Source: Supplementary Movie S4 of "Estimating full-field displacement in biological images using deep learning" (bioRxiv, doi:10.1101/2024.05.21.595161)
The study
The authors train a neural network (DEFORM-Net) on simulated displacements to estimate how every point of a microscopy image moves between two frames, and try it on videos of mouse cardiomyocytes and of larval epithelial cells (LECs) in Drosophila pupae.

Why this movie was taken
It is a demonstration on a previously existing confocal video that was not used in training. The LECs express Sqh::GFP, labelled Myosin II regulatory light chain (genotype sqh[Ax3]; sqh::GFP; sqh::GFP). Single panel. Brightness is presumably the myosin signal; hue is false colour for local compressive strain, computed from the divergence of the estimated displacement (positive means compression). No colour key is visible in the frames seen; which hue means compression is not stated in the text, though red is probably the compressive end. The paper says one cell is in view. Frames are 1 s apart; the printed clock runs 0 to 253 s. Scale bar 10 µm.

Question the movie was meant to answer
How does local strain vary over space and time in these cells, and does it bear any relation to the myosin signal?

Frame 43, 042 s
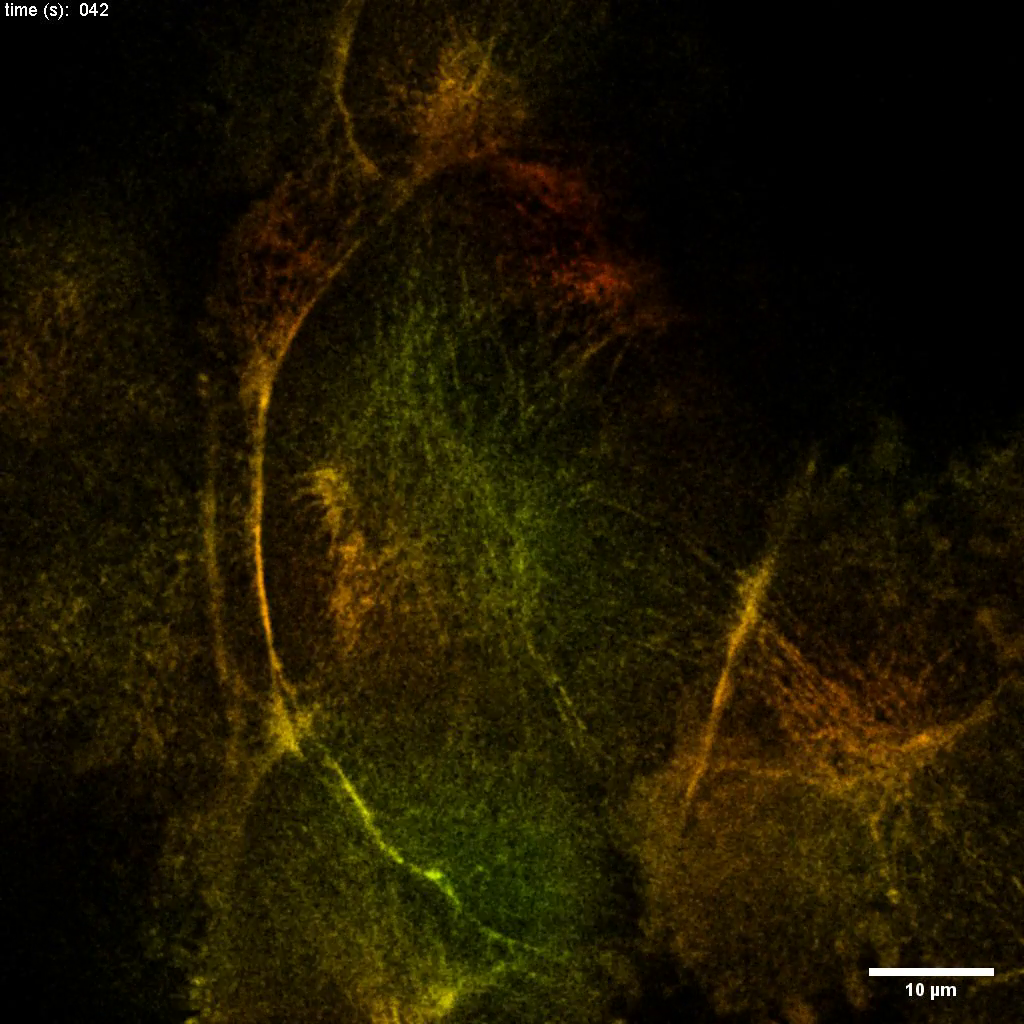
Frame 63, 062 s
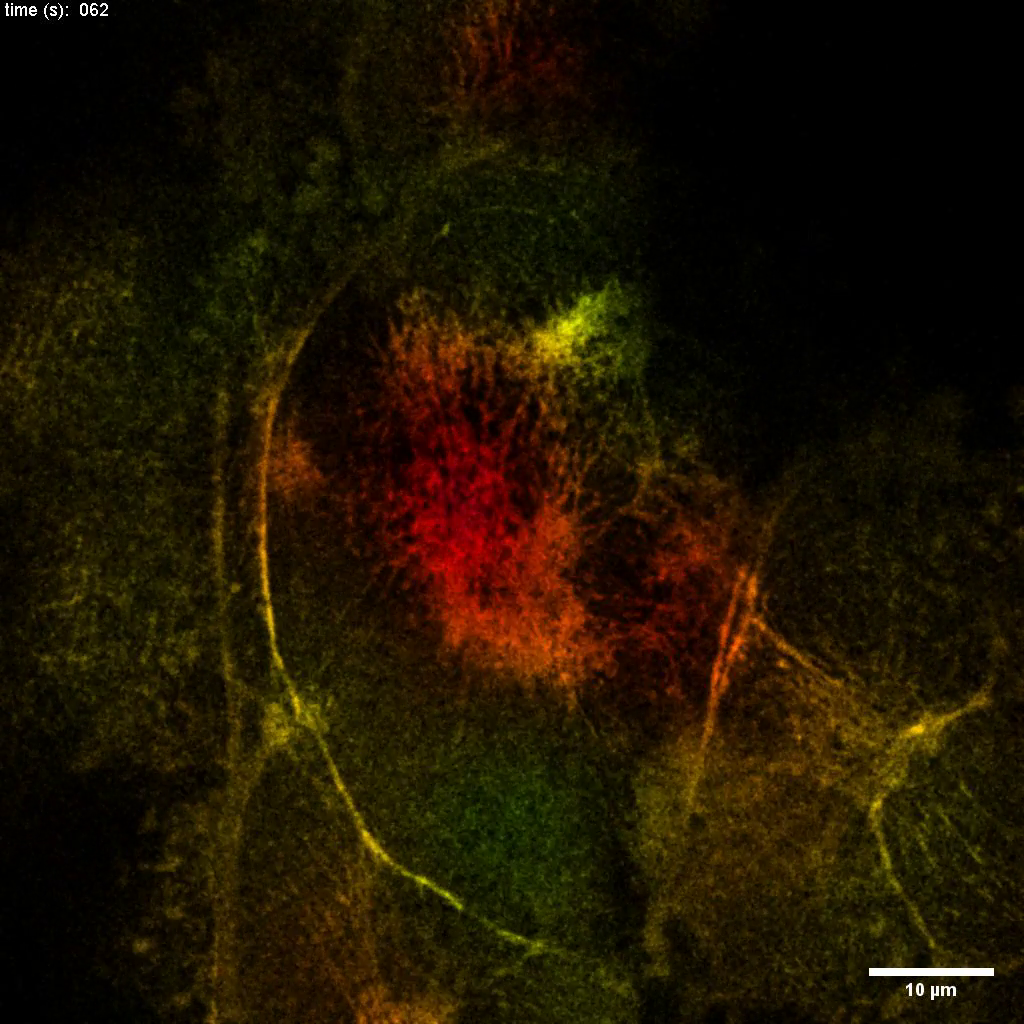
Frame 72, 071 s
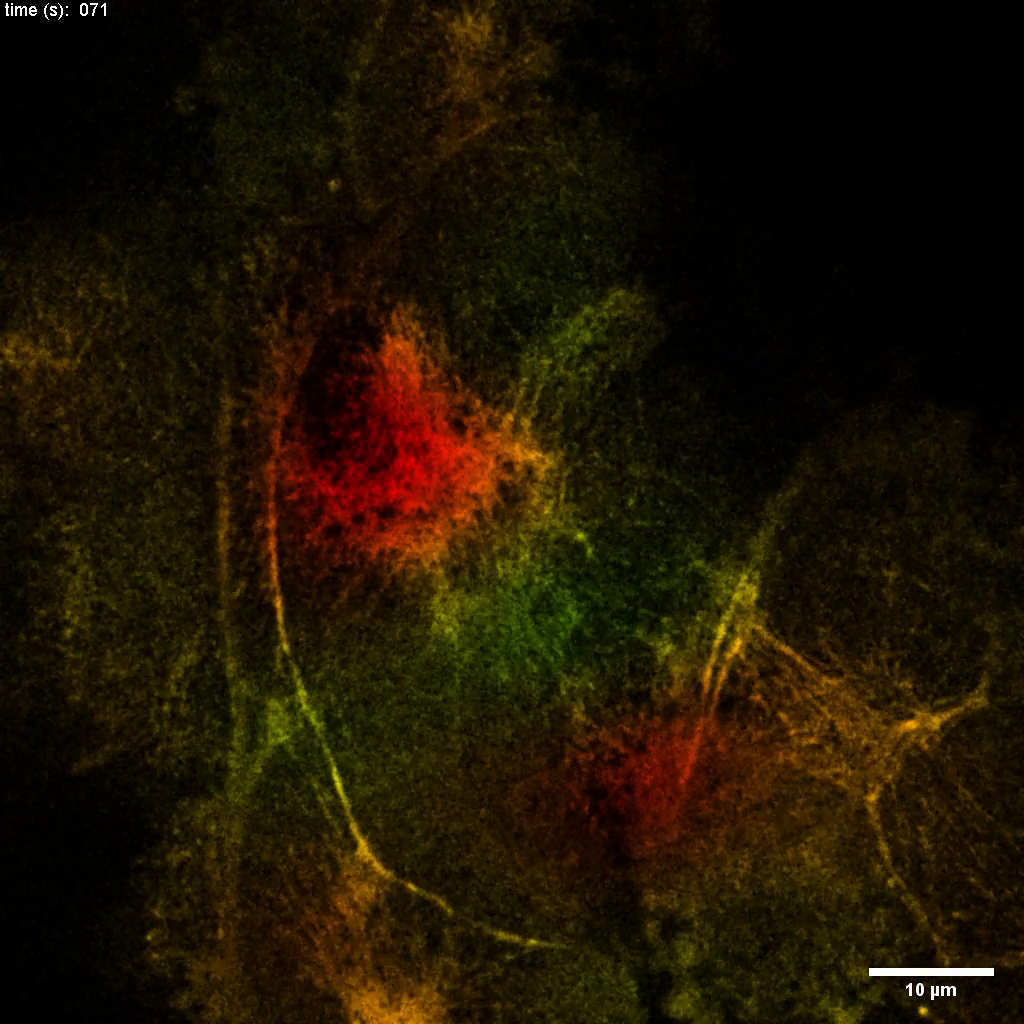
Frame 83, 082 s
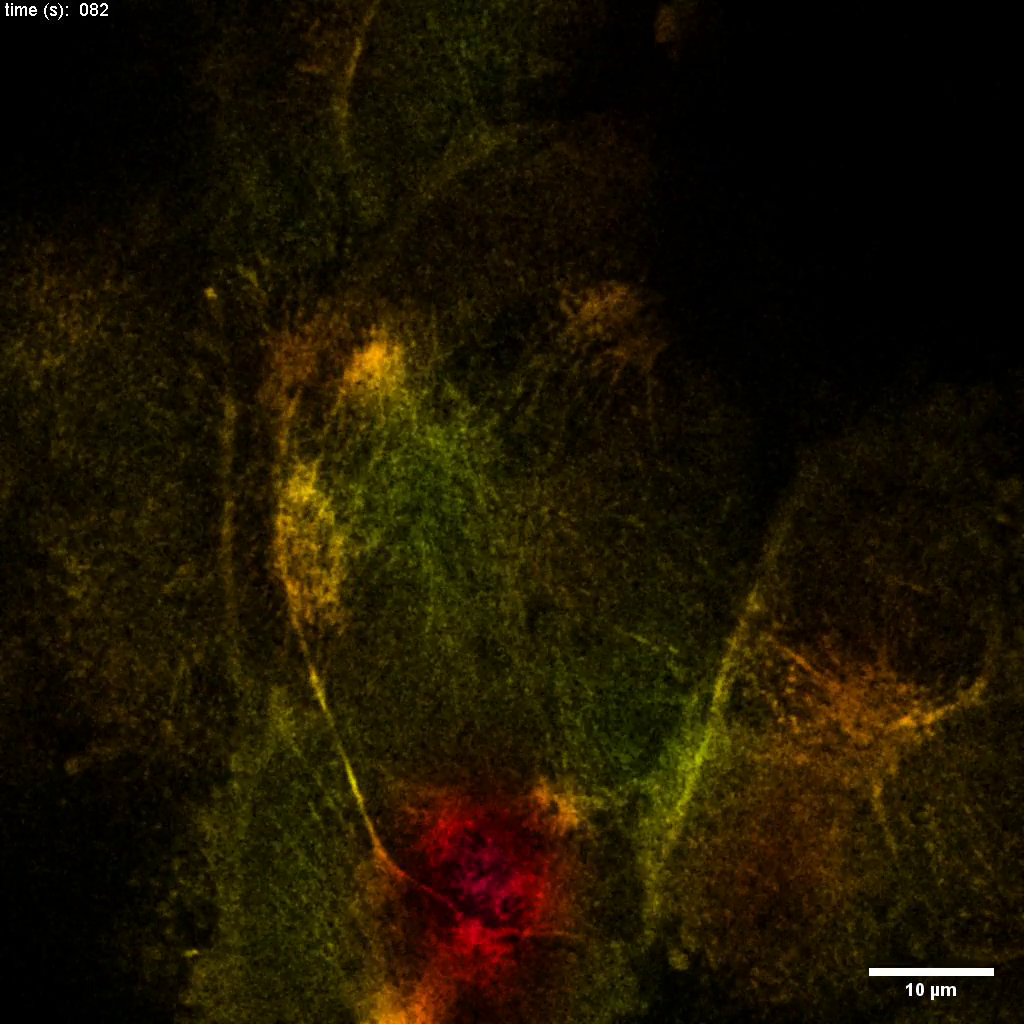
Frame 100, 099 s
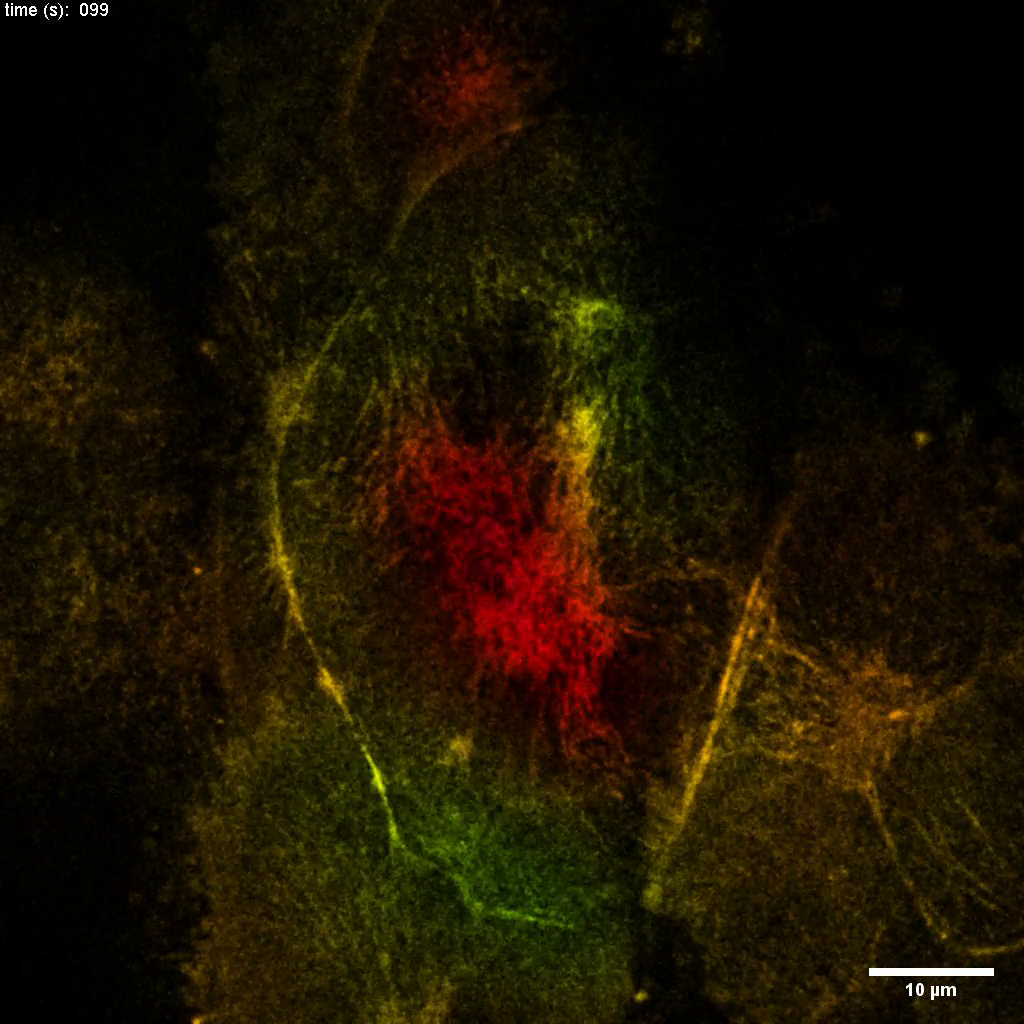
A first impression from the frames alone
Pulses repeatedly end at the same border, and later pulses then start there. Seen: remnants of successive pulses persist as a patch along the side border at frames 37-44, 80-87, 123-132 and 160-181. The next assembly near frame 181 condenses beside the last remnant, and one at 209-220 begins at this border before the contraction travels back through the cell. The notes give the routes separately; the common endpoint and its change into a start site are not explained. Inference: the border may capture myosin, protect it from disassembly, or reflect an excitable Rho-actomyosin wave after local recovery. Anatomy could also simply make this the last region to contract.

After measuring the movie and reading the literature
Myosin pulses sweep toward one border, then reverse
In one fly larval skin cell, four of six pulses of the motor protein myosin moved toward the same curved edge (three of them reaching it) and the fifth began near that edge and moved away, which looks like a travelling contraction in which new assembly mixes with transport, but six pulses in one cell are too few to show that the edge is special.

A larval epithelial cell contracts in pulses, each a cloud of myosin that assembles, compresses the cortex and disperses. The first reader saw pulses end along the curved side border and later ones begin there, suggesting capture, protection or an excitable wave.

The limits come first. This is one cell with six pulses. Four of the five with a clear direction go toward the border, which chance alone would give often (p=0.375), and border and mid-cell timing are not locked beyond chance (p=0.41). The only other LEC recording did not show the pattern, though it is a weak test. Rho activity and myosin turnover cannot be measured here.

Within those limits the sequence is real. Pulses 1-4 assemble progressively toward the border at 0.7-1.2 um/s and pulse 5 runs back at 0.7 um/s. In pulses 2-4 (3 of 6), 49-72% of the late excess myosin lies within 6 um of the border, about 17% of the area measured. Pulse 1 stops 6-12 um short. Pulse 3 also leaves a patch on the far side. Pulse 5 starts beside the remnant, about 8 um in, rather than on the border. Pulse 6 has two starts, one near the border and one far right, while the neighbour's signal also rises.

The mechanism is mixed. Flow toward the border peaks at 0.15-0.21 um/s, four to six times slower than the front. I also asked how much of each rise the measured flow and compression could supply; a synthetic control recovered 93%. In mid-cell they supply 23-39% in six of six pulses, so most of the rise is new accumulation or focus change. In the last 6 um they supply 82%, 27% and 47% in pulses 2, 3 and 4. Transport therefore matters at the border and dominates in pulse 2, against my first reading. Myosin there lasts 17-22 s against 17-18 s mid-cell, giving little sign of protection, but off-rates are unmeasured. A travelling contraction whose direction depends on where the next focus starts fits best, at about 65%; its cause is untested.

The source paper prints stills of the late events in Fig. 6c and tracks in Fig. 4b, but says only that compression matches myosin coalescence. The nearest opened work reports that LEC foci start peripherally in 91% of contractions and dissipate back outward; germband work describes fronts moving to a boundary. What is left is one sequence with one clean reversal: a new case of a known behaviour, of modest interest.

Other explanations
1. Transport to the border with capture or protection there. For: flow and compression explain 27-82% of the border rise in pulses 2-4; width at the border slightly longer in 2 of 3 pulses. Against: they explain a minority in 2 of those 3; front 4-6x faster than flow; little extra duration. Off-rates unmeasured. Transport as a contributor: likely. Capture or protection as the main cause: about 20%.
2. Chance or anatomy: the border is simply last when a pulse happens to start right or centre. For: 4 of 5 directions is not beyond chance. Against a fixed order: pulse 5, and pulse 6 in part. About 35% that nothing about this border is special beyond geometry and start position; compatible with the best explanation.
3. Two loosely coupled oscillators with slipping phase: estimate 124-145 deg mid-movie, above 300 deg late, but with filter edge effects and 6 cycles. The f207-220 patch can be read as the tail of pulse 5 or the start of pulse 6. About 25%; overlaps.
4. Trigger from the neighbour for pulse 6: neighbour-side peak f223, but the inside patch is visible by f207. About 20% for pulse 6, low for pulse 5.
5. Artefact of hue, network or splice: timing measured on the grey copy; under 5%. Focus change contributing to intensity: not excluded.

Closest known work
Nearest: PMC7132776 (Pulido Companys 2020; passages opened), cited as origin of the LEC data. Same: LEC foci start in the periphery of the apicomedial network in 91% of 65 Sqh::GFP contractions (10 LECs, 9 pupae), coalesce centrally, then dissipate toward the periphery; flows moving through the cell are defined. Left as new: several successive pulses biased to one side, then one reversal, in one cell, not found in passages read. Its period is about 180 s (F-actin foci) against about 42 s on this movie's clock; absolute speeds depend on the printed 1 s/frame, the wave/flow ratio does not.
PMC5783953 (Banerjee 2017; opened): medial pulses then flow to a junction; fronts move to either boundary, driven by the dense region rather than the boundary. Same kind of motion; germband cells; alternation not found in passages read.
PMC9000090 (opened): excitable RhoA-actomyosin model with pulses, waves and memory; periodic boundary, no border.
PMC12148041 (opened): actomyosin waves in fly fat body cells, 91% in the rear half; one-sided endpoint, different cell.
PMC5865161 (not opened; abstract): ROCK flow linking junctional Rho1 to medial cortex.

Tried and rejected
My first reading, that myosin is not mainly carried to the border, was too broad: the continuity budget gives 82% for pulse 2 in the last 6 um. The budget for pulse 5 at 0.9-6 um is meaningless (no rise) and was not used. Plane fits failed for pulses 2 and 3. Border/mid-cell cross-correlation of 0.64 did not beat surrogates. The pooled lag fit differs between f1-140 and f140-254 because of the reversal. S3 as a repeat: tracking lost the lower border after f34. First load failed from memory. The far right edge is dark, so distance to the opposite border could not be measured.

